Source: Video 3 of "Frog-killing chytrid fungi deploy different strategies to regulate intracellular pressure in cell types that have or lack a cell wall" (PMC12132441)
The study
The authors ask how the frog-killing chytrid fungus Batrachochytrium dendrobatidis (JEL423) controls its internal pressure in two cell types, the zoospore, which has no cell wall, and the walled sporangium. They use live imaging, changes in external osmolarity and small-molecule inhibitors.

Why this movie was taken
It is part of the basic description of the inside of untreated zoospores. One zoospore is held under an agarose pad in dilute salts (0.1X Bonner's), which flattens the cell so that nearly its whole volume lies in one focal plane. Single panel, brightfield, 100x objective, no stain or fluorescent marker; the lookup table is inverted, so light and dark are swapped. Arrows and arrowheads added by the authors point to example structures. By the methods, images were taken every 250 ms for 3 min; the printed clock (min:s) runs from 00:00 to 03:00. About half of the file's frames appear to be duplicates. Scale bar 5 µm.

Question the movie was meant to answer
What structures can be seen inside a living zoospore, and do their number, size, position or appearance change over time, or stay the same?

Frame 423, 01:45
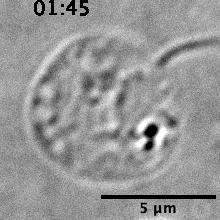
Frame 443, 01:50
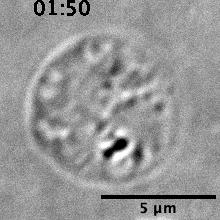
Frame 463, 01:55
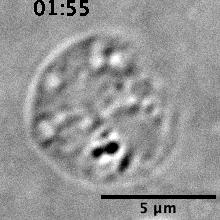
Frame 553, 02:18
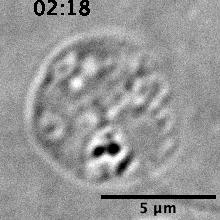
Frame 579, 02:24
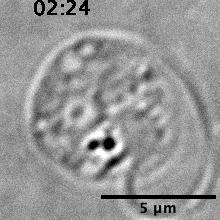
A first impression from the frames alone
One vacuole appears to drain into a neighbour through a narrow bridge. Seen: a small body grows between the compact vacuole and its neighbour as the neighbour shrinks, a bridge joins them by 2:12, and one vacuole about 1 µm wide remains by 2:13 while the cell barely turns. Inference: vacuoles may form a transiently connected network in which fluid or membrane moves from one to another, so a disappearance is not always expulsion. Membrane tension favours growth of the larger compartment, but regulated fusion is equally possible.

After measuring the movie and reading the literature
One fungal vacuole may empty into its neighbour
In one event in one flattened frog-killing chytrid zoospore, a vacuole shrinks to nothing while a touching vacuole swells by a roughly similar amount, which could mean that one emptied into the other, but no test of fluid passing between them was possible.

What would prove a transfer, a marker passing between lumens or a stack showing a shared neck, is missing and cannot be got from unstained single-plane brightfield. What follows is one candidate event in one cell.

Zoospores of this chytrid lack a wall and bail out water with contractile vacuoles. The source study counts each disappearing vacuole as a pump. The first reader suggested that one disappearance was a transfer into a neighbour.

The size changes are real, with corrections. An upper vacuole holds 0.44-0.47 µm² for five seconds (frames 489-509). A small body appears between it and a compact bright vacuole by 513. From 523 to 533, 2.5 seconds, the middle body grows from 0.30 to 0.56 µm² while the upper one goes from 0.37 to nothing. The compact vacuole survives alongside, so two vacuoles remain, not one. The upper vacuole shrinks in place, stays bright until 529, and is drawn out roughly toward its neighbour. Frames are distinct and the cell is nearly still.

Several measurements count against transfer. Treated as spheres, loss and gain differ by 13% at one threshold but about 40% at a stricter one. Summed area and brightness drop over the event. The middle body was growing before the upper one fell steeply, and the rates are only weakly anticorrelated. The narrow bridge is not evidence: the middle body's saddle with the compact vacuole, which does not merge, is equally bright.

Of two touching pairs followed by hand, only this one shows a matched gain. From 553 to 571 the compact vacuole dwindles against the same neighbour, with a stronger apparent bridge, and nothing is gained. So contact alone does not produce the match. An automated screen favoured near neighbours (7/38 against 37/644), but this event is one of the seven and none of five others viewed was convincing. No clear repeat appeared in two other movies; one is too slowly sampled to test it.

Fusion or drainage remains the best single reading, at about 45%; expulsion coinciding with independent filling is close behind at about 38%. Tension-driven growth, regulated fusion and a connected network are untested.

The source paper does not mention such transfers in what I read, and its plot of this cell stops at 45 s. The nearest opened work describes trypanosome tubules and vesicles fusing with a central vacuole, and cites coalescing vesicles in Amoeba and Chlamydomonas. Transfer between two large chytrid vacuoles would be a new case of that kind. Fast imaging with a lumenal dye would decide.

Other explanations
(1) Coincidence: U expels through the plasma membrane while M fills by itself. About 0.38. For: M was growing before U fell steeply; vacuoles in this cell commonly fill and shrink over seconds (Fig. 2A), and C shrinks over about 14 s (513-569) without a gaining partner; summed area and brightness drop. Against: matching end time, similar size, remnant pointing toward M. Screen: neighbours within 0.9 µm gained more than half the lost volume in 7/38 pairs, against 37/644 at 1.5 µm or more (one-sided Fisher p=0.008). But one of the 7 is this event, and 0 of 5 others viewed were convincing, pairs are not independent, and touching segments swap pixels. I give the p value no weight.
(2) U and M were one folded compartment rounding up. About 0.10. For: ring, C- and rod-shaped bodies resolve into round vacuoles at 453-471 and 491-511. Against: U is a clean disc at 489-511 before M is visible.
(3) Overlap at different depths, defocus or segmentation artefact. About 0.07. Against: size falls at steady peak until 529, M grows in place, flattened cell, lipid bodies nearly still. Single plane, so not excluded.

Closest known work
Nearest, opened: PMC11287019 (T. cruzi contractile vacuole complex; passages read). Spongiome tubules and vesicles transfer water by direct fusion with the central vacuole, without a well-defined duct; it also cites Amoeba proteus and Chlamydomonas, where vesicles coalesce during filling. Same: fluid moves between contractile-vacuole compartments by fusion. Differs: organism, electron microscopy, and small feeders joining one central vacuole. What would be left as new: a candidate transfer between two similar large vacuoles in a chytrid zoospore, one event, unproven.
PMC7262877 and PMC9344532 (Dictyostelium; passages read): bladders and tubules form a network. No measured bladder-to-bladder transfer in the passages read.
PMC10529079 (Velle 2023): attempted, not in the open collection, not read.
PMC12818911 and PMC12132441: same study, opened; transfer not reported in what I read.
Eight searches gave no open paper on vacuole fusion in chytrid zoospores; older chytrid electron microscopy was not accessible.

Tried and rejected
Three-disc least-squares fit: unstable, parameters at bounds; replaced by watershed areas. Saddle brightness as proof of a bridge: rejected, C-M scores the same. Automated repeat search: noisy, picks up lipid halo and tubules; 0 of 5 other main-movie candidates and 0 of 3 in Video 5 convincing. Second apparent transfer, C into M at 553-571: rejected, summed proxy halves. Fixed-region union area: contaminated by background (0.65 µm² at 505 against 0.46 for U alone), not relied on; it drops 0.66 to 0.53 at 531-533, against conservation. Corrected from my first draft: the steep phase lasts 2.5 s, not 5 s; volume agreement within 15% holds at one threshold only.

